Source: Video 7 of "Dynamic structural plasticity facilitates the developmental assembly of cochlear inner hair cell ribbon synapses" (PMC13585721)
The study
The authors film living organ of Corti explants from early postnatal mice (P5-P7, 1-2 days in culture). They follow ribbon precursors, the presynaptic scaffold material of inner hair cells, to ask how these behave while synapses form.

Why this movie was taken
It is one of several close-up examples of individual precursors, shown here as fluorescence without computer-rendered surfaces. Magenta is virally expressed, fluorescently tagged RIBEYE, marking the ribbon precursor. Cyan is PSD95-HaloTag labelled with a fluorescent ligand, marking postsynaptic densities of the afferent neurons. The white dot and line are the tracked position of the precursor and its path. The mice carry PSD95-HaloTag; the exact cross and fluorophores are not stated for this clip. No drug treatment is mentioned. Single panel from a 3D spinning-disk time-lapse, corrected for bleaching and drift. The printed clock (h:min:s) runs from about 0:00:48 to 0:43:56; the frame interval is not stated. Scale bar 1 µm.

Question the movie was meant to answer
How do the position, shape and size of a single ribbon precursor change over time, and how does it relate to the nearby PSD95 label?

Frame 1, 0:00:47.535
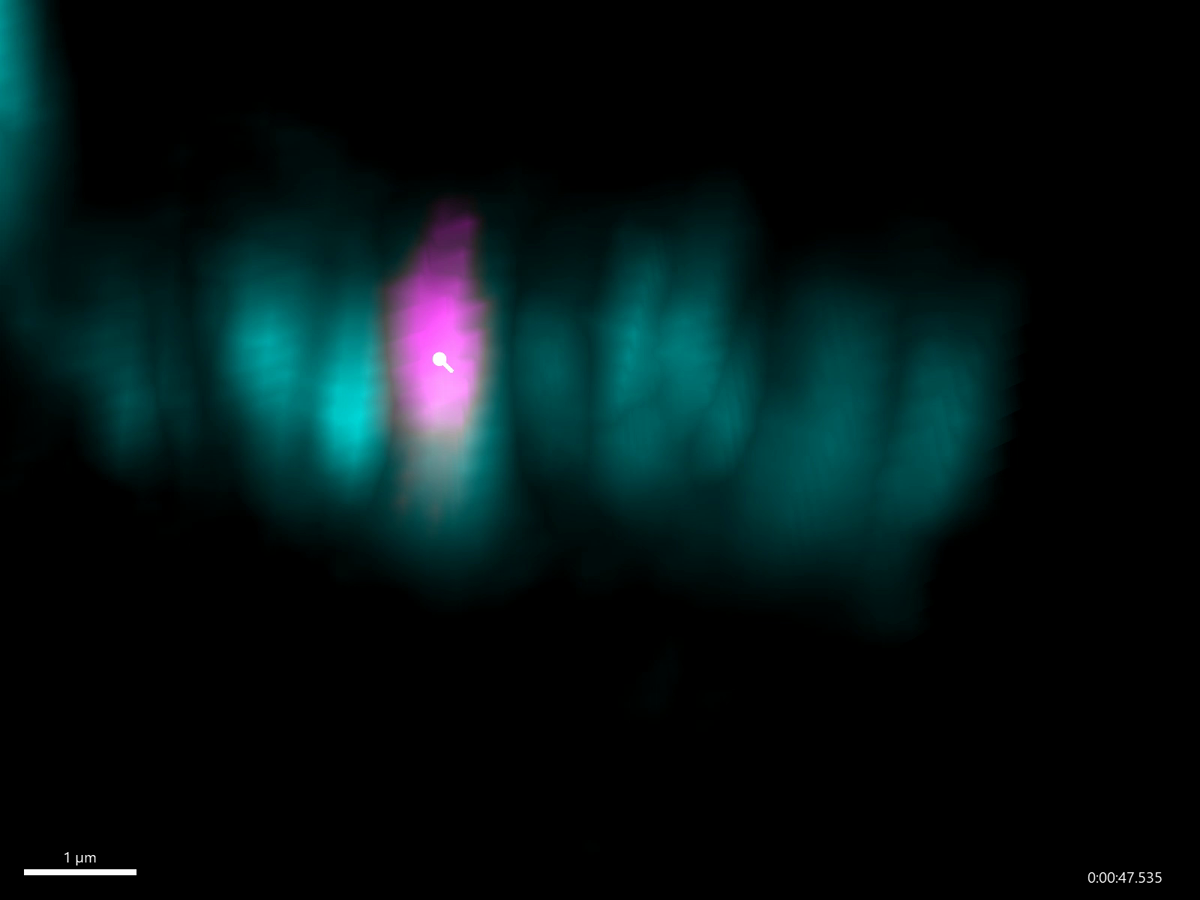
The inner hair cell is still assembling its afferent synapses, and here one of its ribbon precursors already lies against postsynaptic label. RIBEYE is the main scaffold protein of the ribbon, the structure that tethers synaptic vesicles near the Ca2+ channels at the active zone. Across the cleft, spiral ganglion neuron terminals concentrate AMPA receptors on a density containing PSD95. Other work in early postnatal inner hair cells shows that precursors move partly along microtubules and both fuse and split (PMC11042220); as synapses mature, most active zones end up with one larger ribbon. This movie asks whether a single precursor stays anchored, wanders, or changes size beside PSD95.

At this point the RIBEYE body abuts the brightest nearby PSD95 patch along one flank, while a second, dimmer PSD95 patch underlies about half of the precursor and extends slightly past one end, which I will call its tip. That fits a precursor docked at or close to a contact, with the underlying patch as a likely partner, though overlap in projection cannot prove anchoring. Its length, like that of the PSD95 patches, is probably exaggerated by axial blur, so its true shape is uncertain. The other PSD95 patches have no visible RIBEYE partner; their ribbons may be unlabelled, absent or outside the displayed signal. The track is still too short to reveal any mobility.

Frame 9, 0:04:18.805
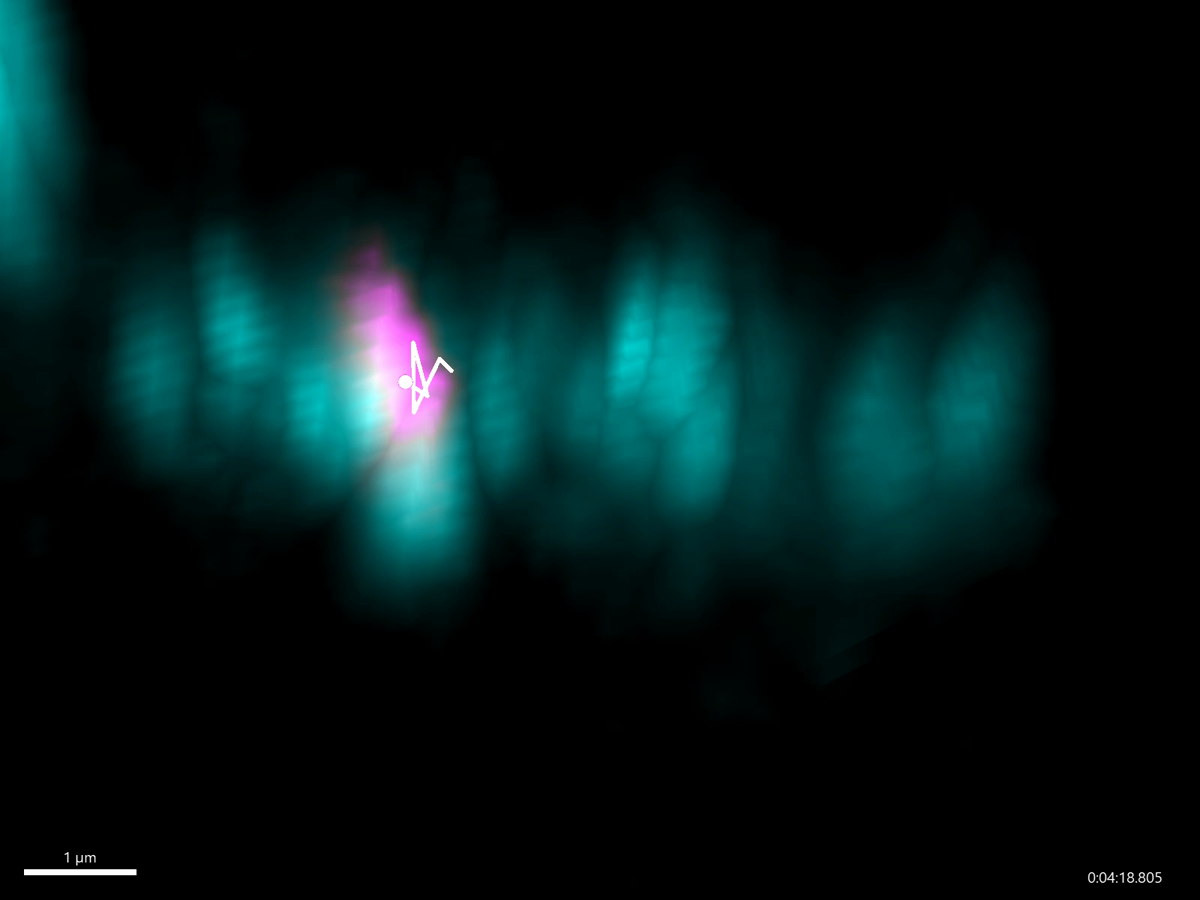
The ribbon precursor jitters within a small territory between a bright PSD95 patch on its flank and the dimmer one beneath its tip, rather than travelling away. Its track reverses repeatedly, with steps of up to about 0.6 µm, yet it ends only about 0.4 µm from where it was at the previous note. This is what a loosely tethered or locally confined body would do; other work interprets such confined tracks as probably membrane-anchored ribbons at active zones (PMC11042220). A sustained run along a microtubule should instead carry it one way, though brief back-and-forth motor steps remain possible. The largest swings follow the blurred long axis, so some of this motion is probably localisation error.

RIBEYE and PSD95 now overlap along the precursor's flank as well as at its tip, after mostly abutting at the flank at the start. The patch beneath the tip also brightens and extends clearly beyond RIBEYE. The precursor may have shifted closer to the flanking density, but neighbouring PSD95 patches also change position and brightness, so tissue motion or terminal remodelling could contribute. The RIBEYE outline lengthens, shortens and tilts without a steady trend, giving no evidence of growth, fusion or splitting.

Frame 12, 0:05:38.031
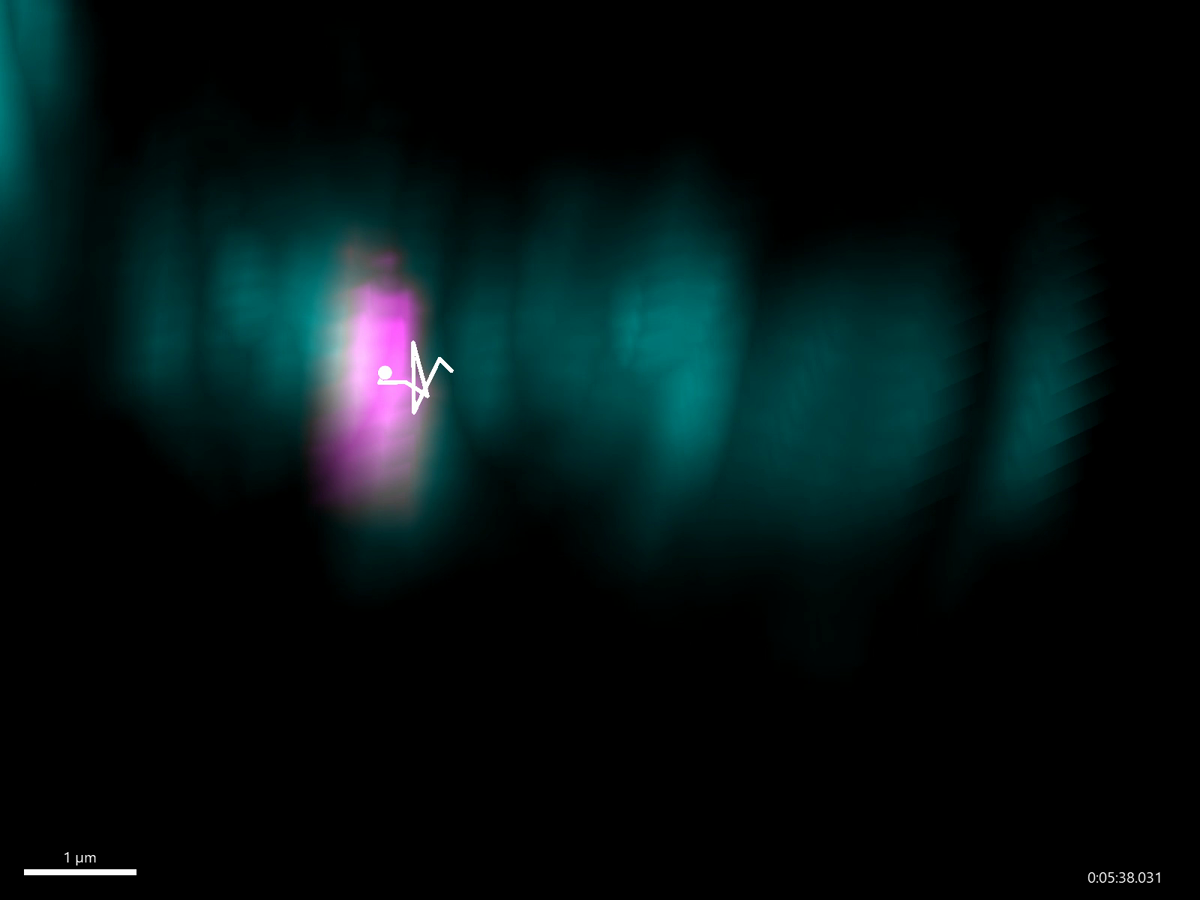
The ribbon precursor stays with its PSD95 contacts, but its small territory creeps sideways. It makes one lateral step of about 0.25 µm, then turns slightly back, ending roughly 0.6 µm from where its track began. This step runs across the blurred long axis, so axial localisation error explains it less well than the earlier swings. Slack in a tether, a brief motor pull or local membrane movement could all cause it. The stillness before the step is not evidence of a pause, because the whole field is identical there, as if a volume were repeated.

RIBEYE signal now reaches farther over the density at the precursor's tip, and its earlier tilt has straightened out. The precursor may have reoriented or reshaped against the contact, but growth is unproven. PSD95 dims and blurs at nearly all contacts together, and distant patches shift too, which points to focus or tissue movement rather than synapse-specific loss of scaffold.

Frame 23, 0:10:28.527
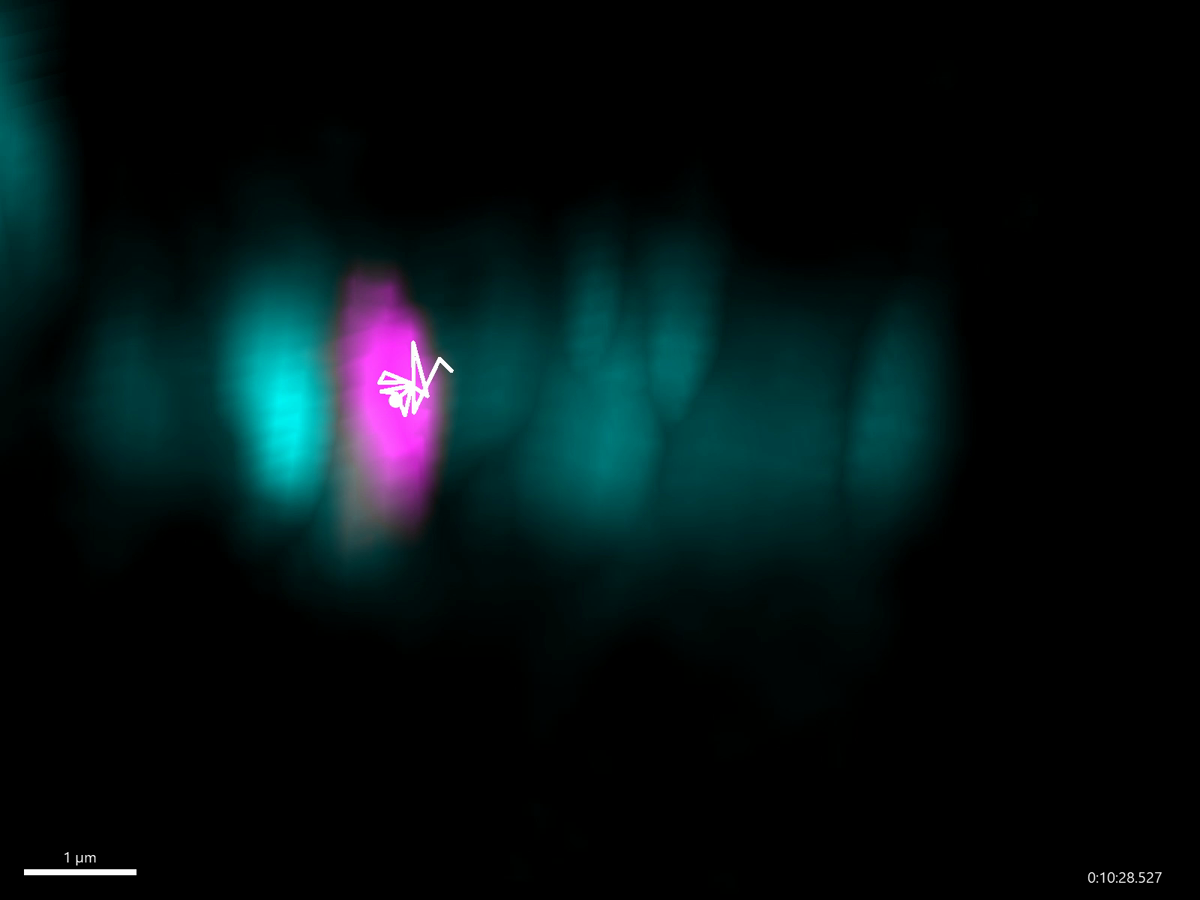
The ribbon precursor stays confined. Over nearly five minutes its track folds back over ground it has already covered, ending only about 0.3 µm from its previous position. The sideways creep I described has therefore not continued, which favours jitter around a tether or within a small pocket over a directed motor run.

Its relation to the postsynaptic label does change. The flanking PSD95 becomes more compact and brighter while most other contacts do not, and a narrow dark gap now separates it from RIBEYE. Overlap at the precursor's tip also weakens, but a fringe persists on the side facing that density. Scaffold may be consolidating there, or a contact may have turned or come into focus. The farthest PSD95 patch shifts more than 1 µm toward the precursor, so tissue deformation or rotation is also involved. The gap therefore does not prove detachment; the tip contact may be the real partner. RIBEYE changes outline and brightness without steady growth, fusion or splitting.

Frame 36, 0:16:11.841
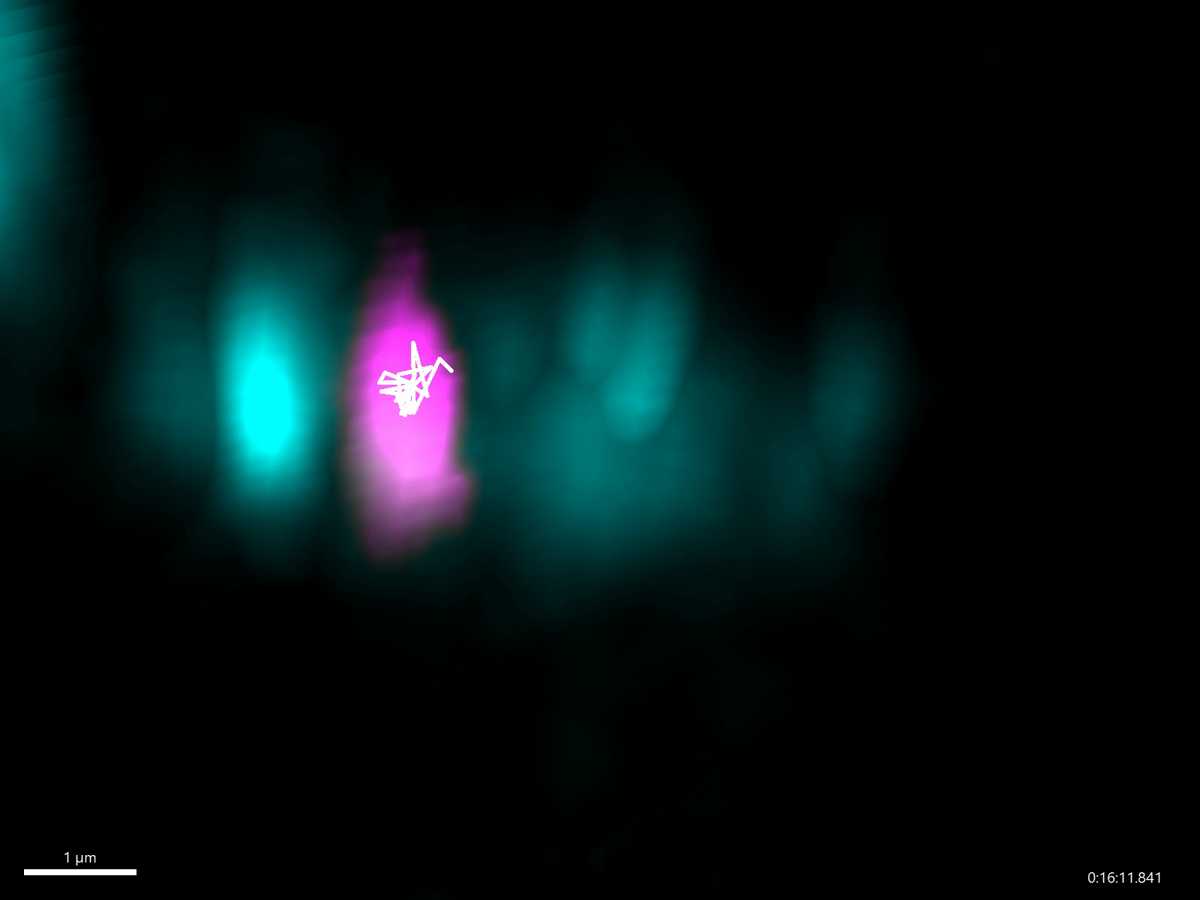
The ribbon precursor remains confined, and its likeliest postsynaptic partner is the density at its tip. Its track makes excursions of up to about 0.4 µm but ends only about 0.1 µm from the previous position, again favouring a tether or small pocket over directed transport.

RIBEYE first leaves PSD95 exposed beyond the tip, then overlaps it broadly by the end, while the gap to the flanking density widens. That flanking density therefore looks like a neighbouring contact rather than the partner. The precursor may have settled or turned over the tip density, though axial blur could create some of this overlap.

Flanking PSD95 brightens further while several other contacts do not. Local scaffold gain is possible, but a faint neighbour also draws closer and may add signal. Contacts on the precursor's other side shift inward, so terminals or tissue are still moving.

RIBEYE lengthens, then shortens, but across these fluctuations it brightens and its outline averages roughly a tenth larger than over the preceding five minutes. The precursor may be gaining material, although brightening alone enlarges an apparent outline and the bleaching correction could contribute. No discrete fusion or splitting is visible.

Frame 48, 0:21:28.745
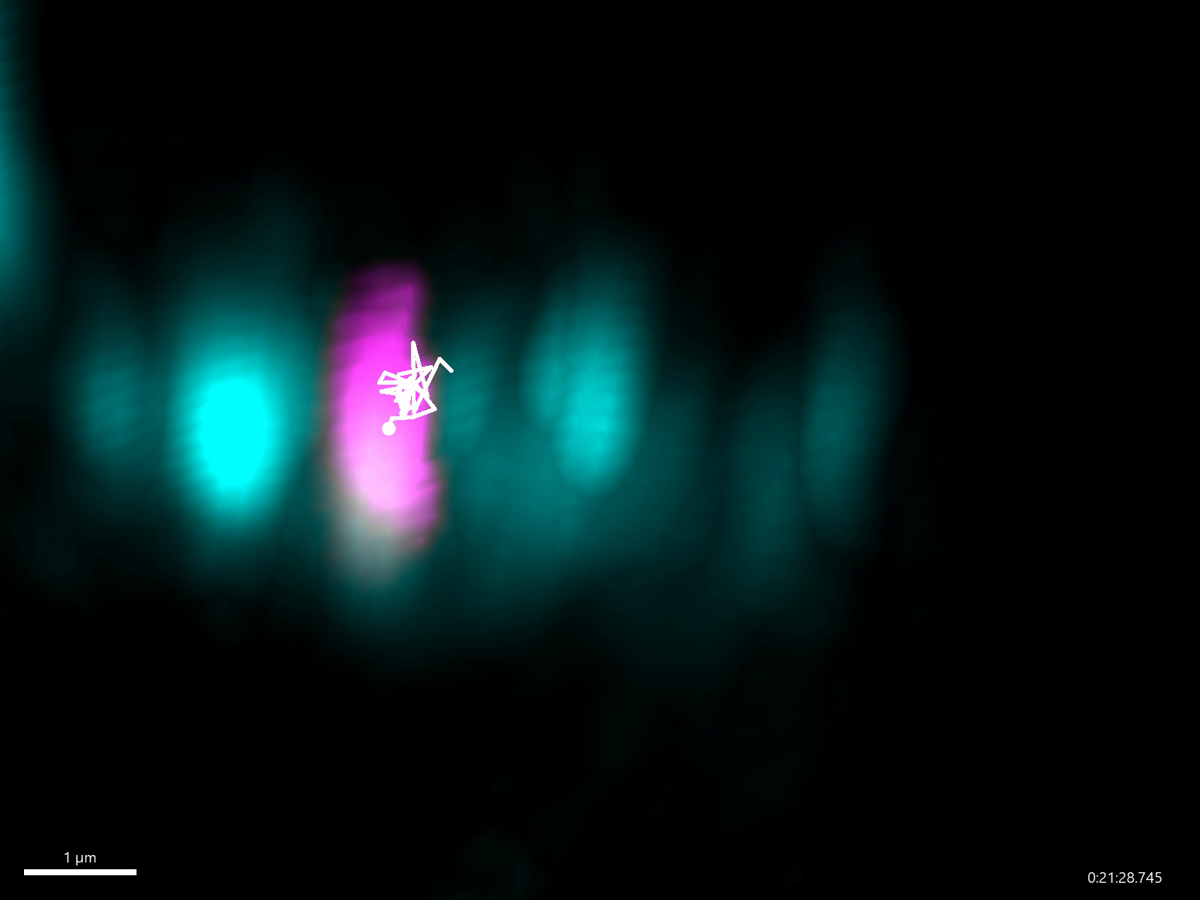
The ribbon precursor still behaves as a tethered body, swinging away from the flanking density and then back. Its gap to that density widens by about 0.35 µm over the first few minutes, then largely closes. The track's final steps run about 0.4 µm in one direction, yet they mostly undo the outward swing and end only about 0.3 µm from the previous position. A short motor pull is possible, but flanking PSD95 and the contacts on the other side end shifted the same way by about 0.3 µm, so much of the net displacement is probably shared membrane or tissue movement.

PSD95 overlap at the precursor's tip fades and returns, finishing strong on the side facing the flanking density. This supports the tip contact as partner, with the precursor pivoting over it or focus varying. Flanking PSD95 stays bright and broadens although its faint neighbour has moved apart, which weakens my suggestion that this neighbour was adding signal.

RIBEYE's outline still fluctuates, but its average keeps rising and is now roughly a third larger than in the first five minutes, with brighter signal. PSD95 across the field ends only slightly above its starting level, so a common change in focus does not easily explain this. Gradual accumulation of RIBEYE is possible, but separate bleaching corrections and clipped brightness prevent a measure of true volume. No fusion or splitting is seen.

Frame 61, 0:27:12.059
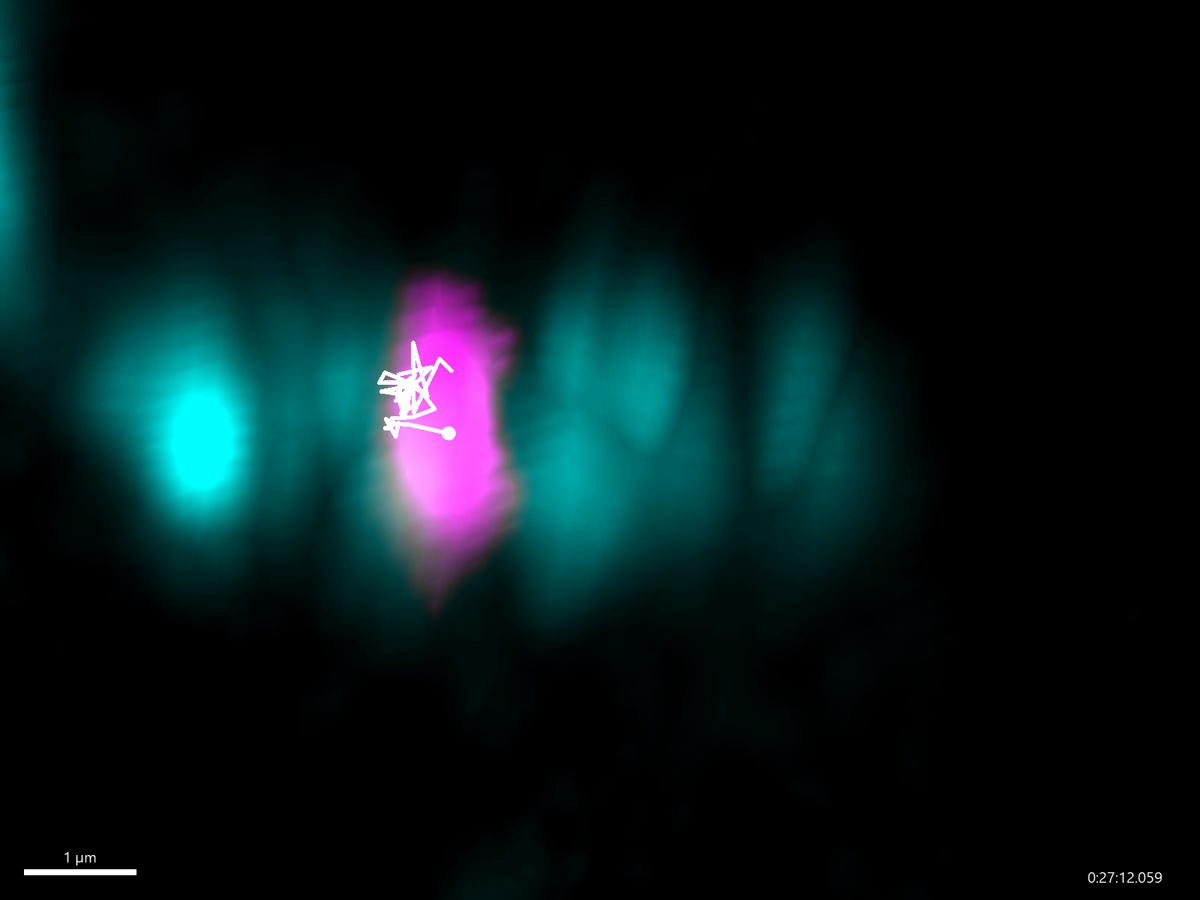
The ribbon precursor breaks several minutes of small movements with an abrupt sideways step, partly slipping off the postsynaptic density at its tip. After moving no more than about 0.2 µm at a time, it shifts roughly 0.35 µm away from the flanking density within the last minute. That density edges about 0.2 µm the other way and the farthest contacts barely move during the step, so simple shared tissue drift cannot explain it. A brief motor pull or release of tether slack could, although local rotation remains possible.

The tip PSD95 follows only part of the way and dims, leaving overlap mainly along the edge facing the flanking density. The precursor-PSD95 link therefore looks looser than mere pivoting would suggest, but contact is not clearly lost. The step also returns the precursor to about its starting lateral position, so it still has not left its small territory.

A faint RIBEYE speck lies beside the precursor, on the side away from the flanking density, just before the step and is no longer separate after it. It could be material rejoining the body, but it appears in a noisier view, so exchange is not established. RIBEYE's tip then tapers and its edge becomes ragged. Its average size levels off near that of the previous interval, apart from a broader outline at the step itself.

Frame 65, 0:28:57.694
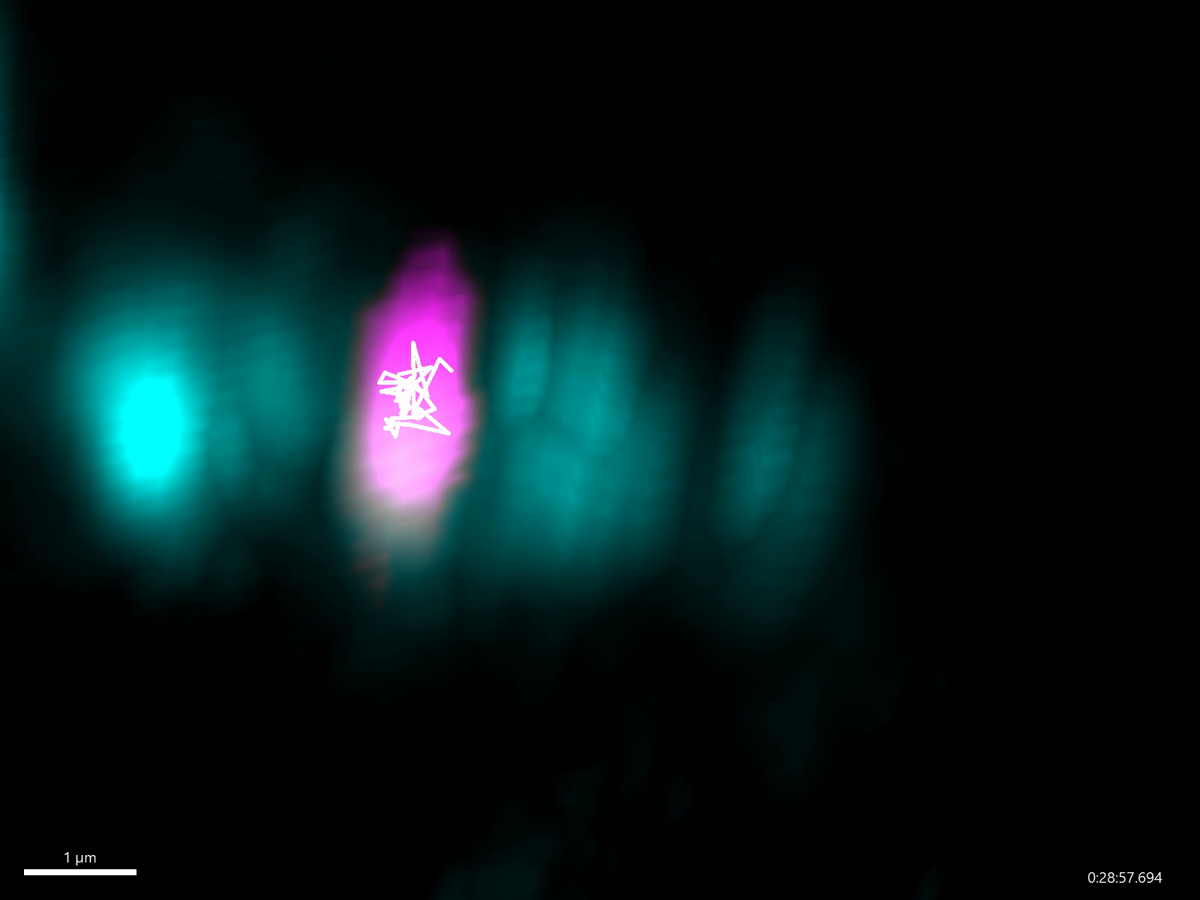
The ribbon precursor swings back over the density at its tip, so the apparent loosening in my last note was transient. It moves about 0.4 µm into the middle of its earlier track, and PSD95 overlap spreads from one edge across most of the RIBEYE tip and stays there. The step looks abrupt, but fields on either side of it are repeated, so its speed is uncertain.

Unlike the outward step, this return is partly shared: the flanking density and the contacts on the other side shift the same way by roughly 0.2-0.4 µm. These neighbours then move again while the precursor's tracked position barely changes and its tip overlap persists. The pair thus stays together as its surroundings shift, favouring an elastic tether or common membrane site over a directed motor run. Local tissue rotation could also contribute. RIBEYE narrows, then lengthens away from the tip contact, a reshaping or tilt that does not establish growth.

